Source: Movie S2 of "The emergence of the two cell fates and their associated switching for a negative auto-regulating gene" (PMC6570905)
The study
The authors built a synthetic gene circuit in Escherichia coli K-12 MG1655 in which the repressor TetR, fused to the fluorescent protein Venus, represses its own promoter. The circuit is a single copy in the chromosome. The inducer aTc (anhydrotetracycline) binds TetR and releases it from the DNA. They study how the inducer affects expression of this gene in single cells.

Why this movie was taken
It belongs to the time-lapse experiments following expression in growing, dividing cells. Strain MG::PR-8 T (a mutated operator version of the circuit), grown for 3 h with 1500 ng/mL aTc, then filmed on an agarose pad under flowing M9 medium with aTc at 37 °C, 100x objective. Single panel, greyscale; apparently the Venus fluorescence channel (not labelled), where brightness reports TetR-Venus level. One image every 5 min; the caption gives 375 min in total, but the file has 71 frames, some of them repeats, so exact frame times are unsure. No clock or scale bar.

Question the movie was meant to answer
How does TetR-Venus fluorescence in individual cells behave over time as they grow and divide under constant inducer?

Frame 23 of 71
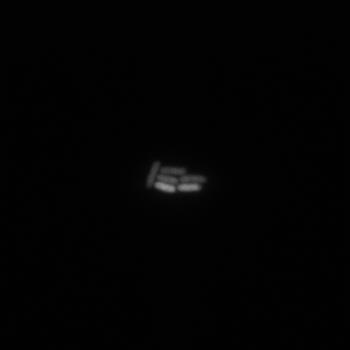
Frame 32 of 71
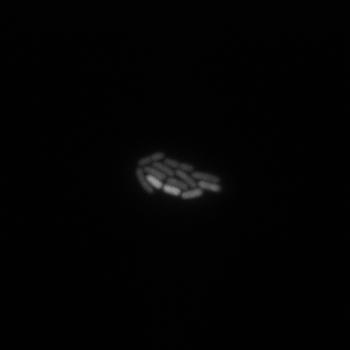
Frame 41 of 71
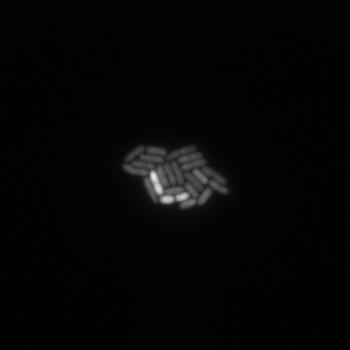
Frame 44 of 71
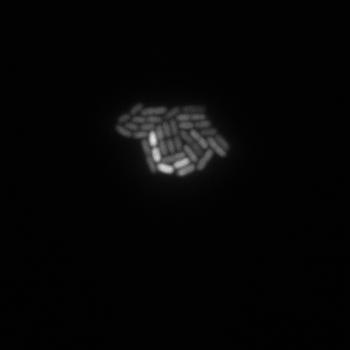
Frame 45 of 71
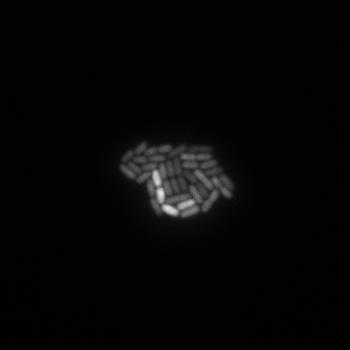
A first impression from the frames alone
High TetR-Venus goes with slow growth, and the branch that regains fast growth is the one that fades. The lower founder's daughters brighten while they elongate and divide more slowly than the faint lineage (frames 19-41). Later the lower-edge half of the same lineage divides about as fast as faint cells and loses its excess, while the inner left half grows more slowly and stays bright, as measured in the summary. Established knowledge: a stable protein rises when dilution slows, and slow growth can also follow from expression load. Inference: reciprocal coupling between growth and this autorepressed gene under aTc could stabilise a high state for several generations. One colony cannot give the direction.

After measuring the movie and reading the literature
The brighter bacterial family is the slower-growing one
In one filmed colony started by two bacteria, the family that grew about a quarter more slowly became the brighter one, and inside its brightest branch the two sub-branches that later grew faster lost most of their extra glow; reduced dilution can explain roughly half of the difference, and the rest is untested.

What could not be tested comes first. There is no constitutive-reporter or P39K movie here, no perturbation, and the 50 ng/mL movie was too noisy. Cause is therefore inferred, from one measured colony and one partial repeat.

The film follows two E. coli founders whose TetR-Venus gene represses itself under constant aTc. I segmented every frame and carried lineage labels through it. The bright family is the slow one: 2 of 2 lower clades grow at 7.3 and 7.5 doublings per 100 frames, 2 of 2 upper clades at 9.8 and 9.4, giving about 21 against 90 objects at frame 56. In the brightest clade, two inner-left sub-branches grow at 7.5-7.7 and end at 137-138; two lower-edge ones reach 9.4 late and fall to 102 and 84, still above faint cells at 62-68.

The relation is not uniform. UR grows slightly faster than UL but is brighter; LL outgrows LR in frames 42-62 yet is brighter; one fading branch was the slowest of four in frames 44-56. Growth opposes change in level in 6 of 7 windows here and 4 of 4 in Movie S1, but 4 of 9 within-clade tests are near zero or positive. Edge distance correlates with growth in some windows.

Slow growth appears before brightness parts, in the single founder pair. That fits dilution. But dilution at constant synthesis per volume would give LL about 0.6 log2 excess, against 1.03-1.13 measured, and brighter sub-lineages synthesise more per area. So dilution explains about half; promoter state or uneven aTc may supply the rest, untested.

The reciprocal loop is not shown. Level relates to later growth only weakly and with mixed sign. The legend of the non-binding strain reports brighter yet faster-cycling cells, though in separate colonies.

The source paper considers growth-driven bimodality and rejects it as growth is comparable. Movie S2 does not fit that statement. I opened Figs 2 and 4; the images of S8 and S9 were not opened, so division times there may bear on this. The nearest known work, RpoS pulses opposed to growth (PMC6297224) and growth-feedback theory (PMC9518899), makes the principle familiar. What is left is a specific inconsistency in this dataset, to be settled by measuring growth and synthesis in all 163 trajectories and in P39K.

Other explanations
(1) Promoter-state switching (the paper's view). FOR: higher synthesis per area in bright cells. AGAINST: it predicts no lasting growth difference, yet 2 of 2 bright clades are slow. Sole cause 0.1; contributor 0.6. (2) Expression load: level slows growth. FOR: partial correlation of level with next-window growth, controlling present growth, is negative in 4 of 5 main windows (+0.29, -0.04, -0.33, -0.36, -0.21) and 4 of 5 in Movie S1 (-0.21, -0.12, +0.25, -0.31, -0.16), but small. AGAINST: slowing precedes brightening; the legend of the non-binding P39K colony gives brighter cells (910 v 556 and 591) with shorter cycles (38 v 46 and 47 min), three single colonies, exposure match unknown. About 0.15. (3) Common cause: uneven aTc uptake or toxicity both slows growth and raises synthesis. FOR: would give slow growth plus higher synthesis per area. AGAINST: untested; aTc per cell was not measured. About 0.3 as contributor. (4) Position. Distance from the colony edge correlates with growth in 3 of 7 main windows (+0.41 p=0.08, +0.61 p=0.0003, +0.40 p=0.005) and 1 of 4 in Movie S1 (+0.53), and not in the rest, so it is a partial confound not excluded for those windows. It cannot explain the two-cell stage. About 0.1. (5) Imaging halo. AGAINST: area, length and counts agree on upper v lower. Under 0.05 for the main growth gap.

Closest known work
Nearest opened: PMC6297224 (opened, passages): in single E. coli cells growth dilutes RpoS and RpoS slows growth, giving multi-generation pulses with level opposed to growth, tested by perturbation. Same: level-growth opposition over generations. Differs: a stress regulator with a tested loop; here a synthetic self-repressor, loop not shown. PMC9518899 (opened, passages): theory in which load plus dilution gives a slow, high state without positive feedback; constitutive, self-activating and toggle circuits, no autorepressor data. PMC4750204 (opened, passages): concentration in E. coli microcolonies as production minus dilution. PMC6570905 (source, opened): raises and rejects the idea for this circuit. PMC6192656 and PMC10853785: abstract openings only. Left as new: only that the source's own Movie S2, and Movie S1 by correlation, show the growth difference that the paper says is absent.

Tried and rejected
Earlier segmentation settings failed. Level as predictor of later growth: small, mixed sign. Growth as predictor of next-window level change: main -0.34, -0.07, +0.03, -0.04, -0.18; Movie S1 -0.37, -0.20, -0.04, -0.32, -0.44, so no lag that fixes direction. Pure dilution rejected: it covers about half of LL's excess and bright sub-lineages synthesise more per area. My first reading that dilution is sufficient early on was withdrawn. Starting level v growth in the main movie: -0.39, -0.48, +0.13, -0.09, -0.26, -0.27, -0.33, significant only in the last two windows. Movie S3 segmentation was unusable. No exact repeated consecutive frames.

